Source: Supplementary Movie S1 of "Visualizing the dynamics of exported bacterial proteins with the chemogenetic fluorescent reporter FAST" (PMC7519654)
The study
The authors fuse FAST, a small protein tag that makes an added dye (fluorogen) fluoresce when it binds, to bacterial surface proteins, and test whether it can be used to image them in live Escherichia coli and Listeria monocytogenes.

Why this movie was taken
It follows E. coli MG1655 carrying a plasmid for intimin-FAST, a fusion designed to place FAST outside the outer membrane. Bacteria from a stationary-phase culture grow into microcolonies on an LB agarose pad at 37 °C with 40 µM HBRAA-3E, a fluorogen previously reported not to enter eukaryotic cells. Single panel, TIRF microscopy, which excites only about the first 200 nm above the coverslip; green shows fluorescence from the fluorogen bound to FAST, plus any background. One frame every 5 min, with a printed clock from 0 to 380 min. No scale bar is visible in the frames checked. The caption does not state whether the inducer IPTG was present.

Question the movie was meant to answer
As the bacteria grow, when and where does intimin-FAST fluorescence appear with this fluorogen, and how does it change over time?

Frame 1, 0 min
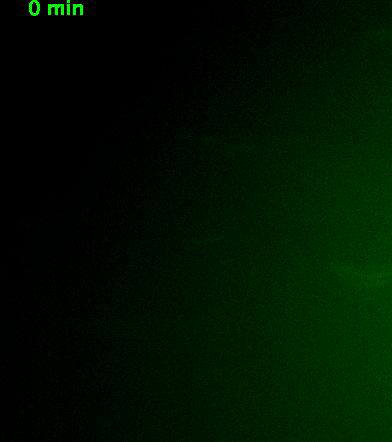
The system is an *E. coli* cell exporting a tagged adhesin. Intimin, from other work, crosses the inner membrane through Sec, then needs the BAM machinery to place its β-barrel in the outer membrane, and its passenger passes outward through that barrel [PMC3467248], carrying FAST here. FAST is dark until it reversibly binds a fluorogen, and it needs no oxygen-dependent chromophore maturation, so signal should follow soon after the tag folds within reach of dye. HBRAA-3E is charged and kept out of eukaryotic cells, so it should favour surface FAST. Small molecules can pass outer-membrane porins, however, so periplasmic FAST might also light up.

Bacteria are already present at 0 min: the paper's brightfield movie of this field shows four small groups of rods lying side by side and end to end, plus two longer solitary rods. Such clumps have probably already divided on the pad. Here the groups appear only as faint, blurred streaks, about 13–19% above the surrounding glow, which is probably free fluorogen under uneven illumination. Fusion carried over from the stationary culture, natural autofluorescence or trapped dye could each give such streaks. No outline is resolved, so label cannot be placed on the envelope. The weak signal therefore means little reachable fusion near the glass, not absent cells, though rods sitting above the thin layer TIRF excites would also look dark.

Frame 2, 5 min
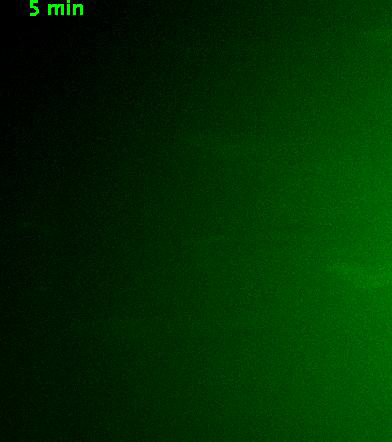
The bacteria are growing, but they gain no clear intimin-FAST label. Brightfield imaging of the same field shows the area covered by rods rising about 7% in 5 min, so they are not waiting in lag. The glow of the whole field meanwhile becomes much brighter, everywhere at once and with the same lopsided gradient. Export should instead brighten rods against their surroundings, so this rise is probably not new surface protein. Free HBRAA-3E accumulating near the glass, or a shift in focus or TIRF angle that excites more out-of-layer dye, would explain it; the frames cannot separate these.

The faint streaks lie over the rod groups. They brighten less than in proportion to the glow, and stand only about 7–10% above it, so the cells do not gain label relative to their surroundings. From here, fusion display should be judged by the contrast of cells against their local background, not by total brightness.

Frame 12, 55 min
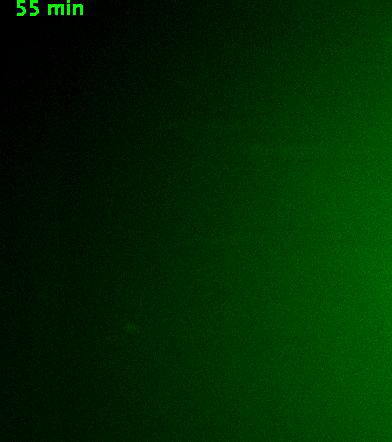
The bacteria double their biomass without displaying resolvable intimin-FAST. In brightfield the rods cover about twice their initial area by 55 min, and the central group doubles in roughly 48 min, yet these groups stay close to background in TIRF. Fusion synthesis that is off, or too slow to outrun dilution by new envelope, would fit; rods held just above the TIRF layer would also look dark.

The faint streaks over the rods fade between 5 and 10 min, as the general glow falls. That is too fast for dilution, since the cells grow only about 7% in that time. A focus or excitation change, or bleaching of autofluorescence or trapped dye, is more likely than loss of exported protein.

The exception is a small, compact patch, hinted at by 45 min and clear by 55 min. It lies inside the largest, dim group and is no bigger than one rod, close to where rods stand at an angle to their neighbours. A rod pressed closer to the glass, an early-labelled cell, aggregated fusion or retained dye could each produce it. Its signal cannot be placed on the surface rather than in the periplasm. The surrounding cells remain dark, so it does not show that the group has begun to display label.

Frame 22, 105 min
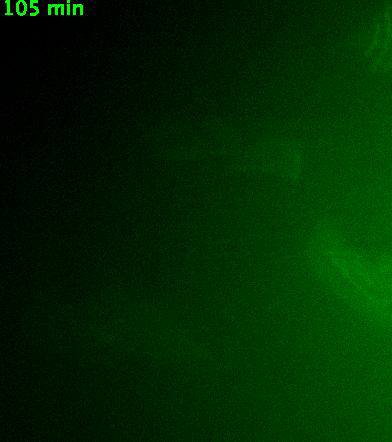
All four microcolonies now display enough reachable intimin-FAST to stand out from the background. The brightest and marginal groups rise above their surroundings from about 75–80 min, and the central and dim groups from 85–90 min. By 105 min the excess is about 20–25% and 6–9% respectively, while the general glow stays similar, so new label, or closer contact with the glass, fits better than an illumination change.

Growth slows over the same period. In brightfield the central group grows about 1.7-fold in 50 min, doubling in about 63 min rather than 48. Slower growth dilutes fusion less, so accumulation need not mean faster synthesis.

The label resolves into thin lines: a hooked edge of the central group, curved lines in the marginal group and a line within the brightest one. TIRF reaches mainly the underside of each rod, so such lines cannot separate surface from periplasm. The 55 min patch persists inside the dim group and then spreads into a faint haze as that group begins to show.

A long solitary rod between the groups lengthens until about 80 min, then stalls, and shows no label above background. Display may therefore differ between cells, or this rod may sit farther from the glass.

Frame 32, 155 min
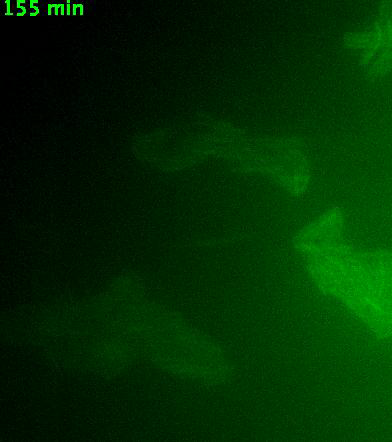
Microcolonies accumulate reachable intimin-FAST while their growth slows. Against a fairly steady surrounding glow, the signal above background about doubles in the brightest and marginal groups and rises at least threefold in the central and dim groups. In brightfield the central group grows only about 1.3-fold over these 50 min, a doubling time near 137 min. Continued synthesis with weaker dilution would raise fusion per unit envelope, so expression need not have increased. Crowding, light stress and the burden of export are possible causes of the slowdown, but none is tested. Cells settling closer to the glass could also brighten and sharpen.

The group around the 55 min patch becomes a broad, lobed body, and the brightest group sharpens a side lobe. Brightfield resolves each group as a single layer of packed rods, and the fine TIRF lines tend to run along the rods themselves rather than along their borders. They therefore mark single cells near the glass and cannot separate surface from periplasm.

A thin streak between groups also emerges. It overlies the long solitary rod, which is barely lengthening and carries far less label than the colonies. Brightness differences between groups partly follow the illumination gradient, so they do not show unequal expression.

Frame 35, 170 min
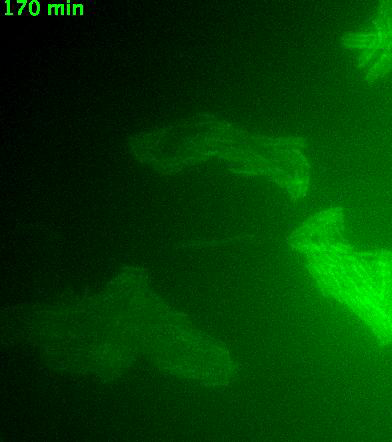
The bacteria appear to gain label in a step that is probably largely optical, on top of continued fusion accumulation. Between 155 and 165 min signal above background rises about 1.6–1.8 times in all four groups, including the slow solitary rod, while the cell-free glow rises by about a fifth. It then changes much less to 170 min. In brightfield the cells spread only about 8% over these 15 min. Four separate colonies would not be expected to make most of a second dose of fusion together in 10 min, so better focus or a shifted TIRF angle is the likelier main cause.

The marginal group resolves into parallel lines with darker gaps. These lines are probably contact strips of single rods. The thin isolated streak is a long solitary rod that begins to elongate again.

At 160 min one long arc flares within the central group and is gone by 165 min, too brief for stable envelope label. It follows a row of curved rods, extending farther than the whole solitary rod, so it may be one filament or several rods end to end. The rods remain in place in brightfield afterwards, which argues against lysis. Transient dye entry or movement toward the glass are guesses.

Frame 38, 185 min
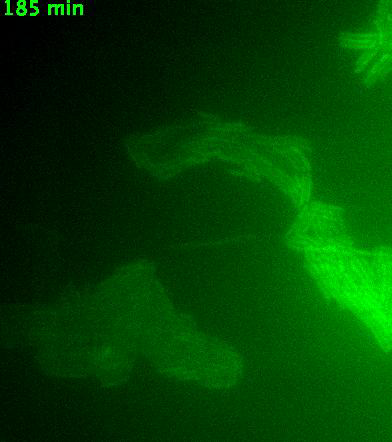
The microcolonies are now growing into one another. The tip of the central group and the side lobe of the brightest group close their gap step by step and touch by 185 min. Both edges advance, and the lobe changes from a rounded corner to a blunter block, as expected if elongating rods push their neighbours outward and realign. The contact shows no extra intimin-FAST signal, so the frames give no sign of label gathering there.

The dim group also pushes its lobes outward, while its label relative to local background stays level. Insertion of new fusion may now roughly keep pace with envelope growth.

The slow spread reflects slow growth rather than cells hidden above the TIRF layer: brightfield shows mainly a single layer of rods whose total area would double in roughly two hours, far slower than the 20–30 min possible on LB at 37 °C. Export burden, light stress or local depletion could contribute, but the frames do not test these. The isolated streak marks a long rod that is lengthening slowly again without dividing.

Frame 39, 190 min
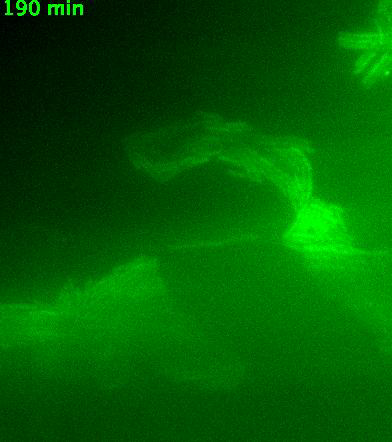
The bacteria on one side of the field stay where they are, although their intimin-FAST signal dissolves into haze. Between 185 and 190 min most of the brightest group blurs, the adjacent lobes of the dim group fade with it, and both lose their fine lines within one frame while the background around them rises. Proteolysis, shedding or bleaching should not strike parts of two colonies so abruptly and spare their neighbours. Brightfield of the same time point shows every colony in place, with sharply resolved rods and no gap, fluid pocket or rearrangement. A disturbance of the TIRF illumination or focus is therefore the likeliest cause. A lift of only a few hundred nanometres could darken cells in TIRF without showing in brightfield, so a very small detachment cannot be excluded.

The brightest group's side lobe and the dim group's far flank brighten at the same moment; five minutes is short for so much new export, so they were probably lit more strongly. The central and marginal groups hardly change shape. The isolated streak becomes clearer because the long solitary rod is also better lit.

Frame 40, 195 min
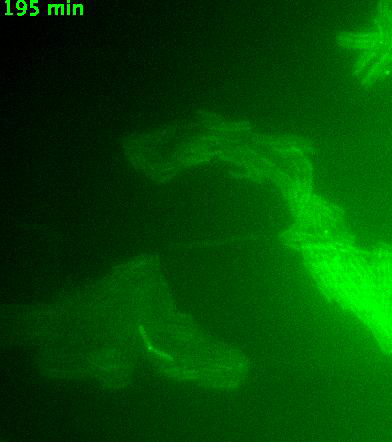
The bacteria again give sharp TIRF images, with their intimin-FAST label intact. The brightest group goes from haze to a dense body with a sharp, finely notched edge, and the dim group's lost lobes regain faint lines. Recovery this fast, across two colonies at once, is too quick for new synthesis and export and argues against shedding, proteolysis or bleaching. Rods kept their places in brightfield throughout, so a brief focus or illumination fault fits better than lifting of the cell layer. The brightest group's side lobe and the dim group's far flank dim back as the surrounding glow falls, so their gain at 190 min was not lasting export either.

Within the dim group, a thin bent line now stands out, brightest at its bend. In brightfield it overlies two rods joined end to end, with the bend at their junction. Both rods were already there at 190 min and look like their neighbours. They may be binding more dye because their envelopes have become leaky, or touching the glass more closely; unusually high expression in two sister cells could look the same. Whether the line lasts will help separate these.

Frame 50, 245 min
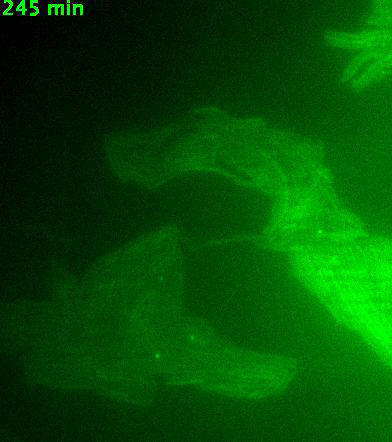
The colonies keep growing while intimin-FAST label stays roughly level, so synthesis and insertion of fusion probably about match dilution. In brightfield the total cell area would double in about two hours. The dim group's rounded lobe lengthens steadily into a blunt tongue of lengthwise lines. The central group's neck thickens, and the brightest group fills a notch, as expected when elongating rods push and align their neighbours.

The long solitary rod finally divides. It has grown to about twice its initial length, a constriction appears near one end by 205 min, and a short daughter separates beside the dim group's apex. The other end reaches the brightest group's side lobe by about 220 min, so it bridges two colonies, and the short daughter is then tilted as the apex advances. It remains faint in TIRF, so a growing cell can carry much less reachable label than its neighbours, or sit farther from the glass.

The bent line is gone by 200 min, but both rods beneath it remain in brightfield, so lysis is unlikely. A point persists near their junction and moves little; a second appears by about 215 min. Aggregated fusion or trapped dye are guesses. In the marginal group, two bright bands flank a darker strip that is roughly a rod wide, so they mark different cells rather than the two sides of one envelope.

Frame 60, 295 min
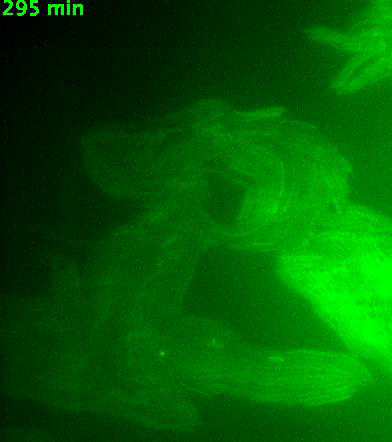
The colonies are merging through growth spread along their lengths, while intimin-FAST label holds fairly steady. Measured from the first point, the second point in the dim group's tongue lies about 1.3 times farther away than at 245 min, and the tongue's tip about 1.5 times. Cells along the tongue are therefore elongating, not just those at its edge, and inserting enough new fusion to offset dilution.

The dim group's apex meets the central group by 285 min, enclosing a shrinking cell-free gap. The daughters of the solitary rod are swung aside and taken up along the edge of this junction. The central group's rods curve more tightly, as in a sheet buckling under growth pressure. In the dim group's interior, brightfield shows the first rods lying over others from about 280 min. In other *E. coli* microcolonies under agarose, in-plane pressure likewise drives cells out of a single layer [PMC4208374], so TIRF now begins to miss some growth.

At 255 min a long, winding line flares through the central group and fades by 260 min. It runs through much the same part of the group as the 160 min arc and is much longer, so the same row may have flared twice as it grew. Whether this is one filament or several rods end to end is unclear. The rods remain afterwards, so lysis is unlikely; transient permeability is a guess.

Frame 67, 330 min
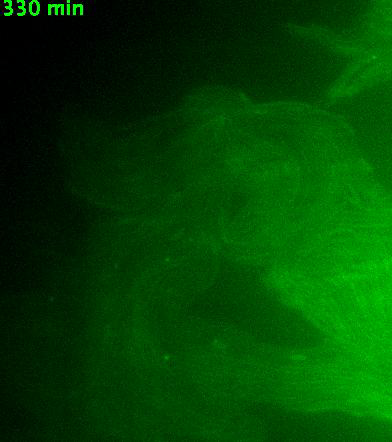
The merging colonies keep growing and closing their remaining gaps. The dim group's tongue reaches the brightest group by about 310 min, enclosing a second cell-free pocket, while the first gap narrows to a slot. The dim group's arm bulges into the new pocket and its rods bend into arcs, as expected when elongating rods are confined and buckle. Brightfield shows more rods lying over others in the dim group's interior, so part of the growth now goes upward, out of reach of TIRF.

Intimin-FAST signal rises until 305 min, then drops in steps at 310 and 330 min, partly recovering between them. The cell-free glow falls with it, and the central group's brightness relative to that glow does not decline. The cells have therefore probably not lost fusion: weaker excitation, a focus shift or less free HBRAA-3E fits better. The fading of fine lines also fits defocus or cells rising from the glass.

Along the tongue, the two points keep nearly the same spacing while a bright streak nearer the tip moves away, so elongation now looks uneven. A few new points appear, mostly in the dim group's arm; aggregated fusion or remnants of dead cells are guesses.

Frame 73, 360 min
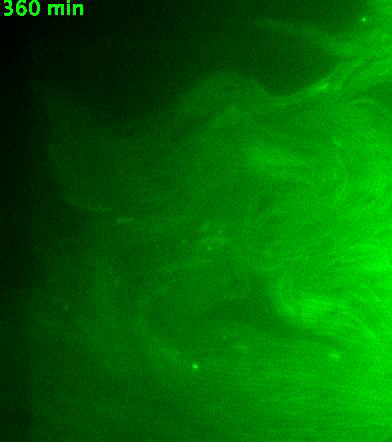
The separate colonies are fusing into a nearly continuous sheet as elongating cells push into the last spaces. The marginal group's lower projection and the flank of the central group have come together; by about 340 min their rods join into one strand, and the central group then fills the cell-free space beyond it. The brightest group's straight edge curls into a hook as its pocket narrows, which suggests compressed rods bending and rotating. The tongue's points and streak all shift toward the brightest group, including the once nearly stationary first point, so the tongue now moves largely as a block, with modest stretching.

Intimin-FAST signal recovers across the colonies, mainly from 345–350 min, and the cell-free glow rises with it. Such a shared rise favours changed focus or excitation over renewed export. The strand at the new junction and a hazy patch within the central group brighten more than their neighbours. Brightfield shows rods lying over one another next to that patch, so growth pressure is probably stacking cells there or pressing lower ones against the glass. Local accumulation of fusion is possible but unproven.

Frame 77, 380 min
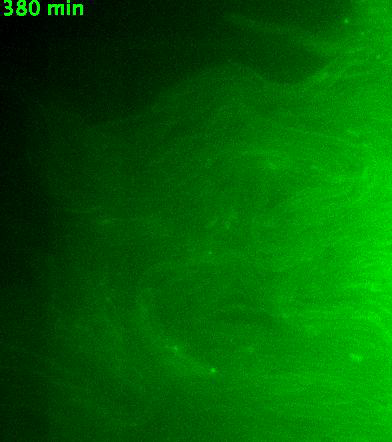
The bacteria are still elongating in a nearly closed sheet, and their growth is squeezing out the last cell-free spaces. The pocket beside the brightest group narrows to a thin slit as cells of the dim group's arm press in, and the marginal group's projection lengthens while the opening beside it shrinks. Along the tongue, the first point and the streak keep moving the same way, the streak slightly farther, so cells between them are still elongating a little as they are pushed along. In brightfield many rods in the dim group's interior now lie over others, so some cells have left the TIRF layer.

Intimin-FAST signal rises until 375 min, then drops across all colonies by 380 min, with fine lines blurring. The cell-free glow falls too, and the central group's brightness relative to it does not decline, which favours focus or excitation over protein loss. Overall, label emerges at about 75–90 min, after at least one doubling of cell area, accumulates as growth slows to about 155 min, then is raised further by a shared, probably largely optical step. After that it roughly keeps pace with growth between shared swings. The lines mark rods near the glass; surface and periplasmic fusion remain indistinguishable.

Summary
*E. coli* makes intimin-FAST in the cytoplasm. From other work, Sec carries intimin across the inner membrane, and its β-barrel needs BAM to reach the outer membrane, letting the passenger out [PMC3467248]. FAST lights up only when it binds HBRAA-3E, so signal reports fusion that dye can reach. Brightfield of the same field (Movie S2) shows small groups of rods already at 0 min, growing with a doubling time near 48 min while almost unlabelled. Label emerges at about 75–90 min, and four microcolonies are clear by 155 min. Growth slows meanwhile, to a doubling time near 137 min, so accumulation may owe as much to weaker dilution as to more synthesis. A shared jump at 155–165 min is probably largely optical; afterwards label and growth stay near balance. Colonies touch from 185 min, merge as elongating rods push and bend one another, and from about 280 min begin to stack. By 380 min they form a nearly continuous sheet. Abrupt shared swings, such as the blurring at 190 min reversed by 195 min while rods kept their places, probably reflect focus or excitation rather than protein turnover.

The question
The movie answers partly. Faint streaks over the rods at 0–5 min vanish by 10 min and may be carried-over label, autofluorescence or dye. Lasting label appears at about 75–90 min, after cell area has at least doubled, strengthens to about 155–170 min and persists through 380 min. It is not simply a delay before cells arrive or begin growing. The thin lines tend to follow rods, and the bright bands of the marginal group are separate cells rather than the two sides of one envelope. The lines therefore show label near the glass in individual rods, but cannot distinguish surface from periplasmic fusion. A few points may be aggregates. With a different fluorogen, HBR-3,5DM (Movie S3), label also builds up from near darkness, so a gradual onset is not peculiar to HBRAA-3E. Unknown IPTG status, uneven illumination and no untagged control prevent firm conclusions about expression or specificity.

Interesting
Label rises just as growth slows (about 75–155 min). Reduced dilution, later induction, or growth slowed by export itself could explain this. Confidence is high for the timing, low for cause. Comparing empty-plasmid cells and IPTG doses, with fusion per cell measured by blot, would separate these.

A long solitary rod doubles its length over 200 min before dividing and stays far dimmer than nearby colonies. It may express little fusion, or touch the glass poorly. Confidence is high that it is a growing cell, low on cause. A constitutive cytoplasmic reporter with a membrane dye could separate these.

Long lines flare at 160 and 255 min along rows of rods in the central group and disappear within one frame, and two joined rods flare at 195 min. The rods remain in brightfield afterwards, so lysis is unlikely; transient dye entry or closer glass contact are guesses. Confidence is low. Faster imaging with propidium iodide could test this.

Compact points persist and are carried by the colonies (295, 380 min); one began at the junction of the two rods that flared at 195 min. Aggregated fusion or trapped dye are possible. Confidence is moderate that they move with cells, low on identity. An IbpA reporter and protease shaving could distinguish these.

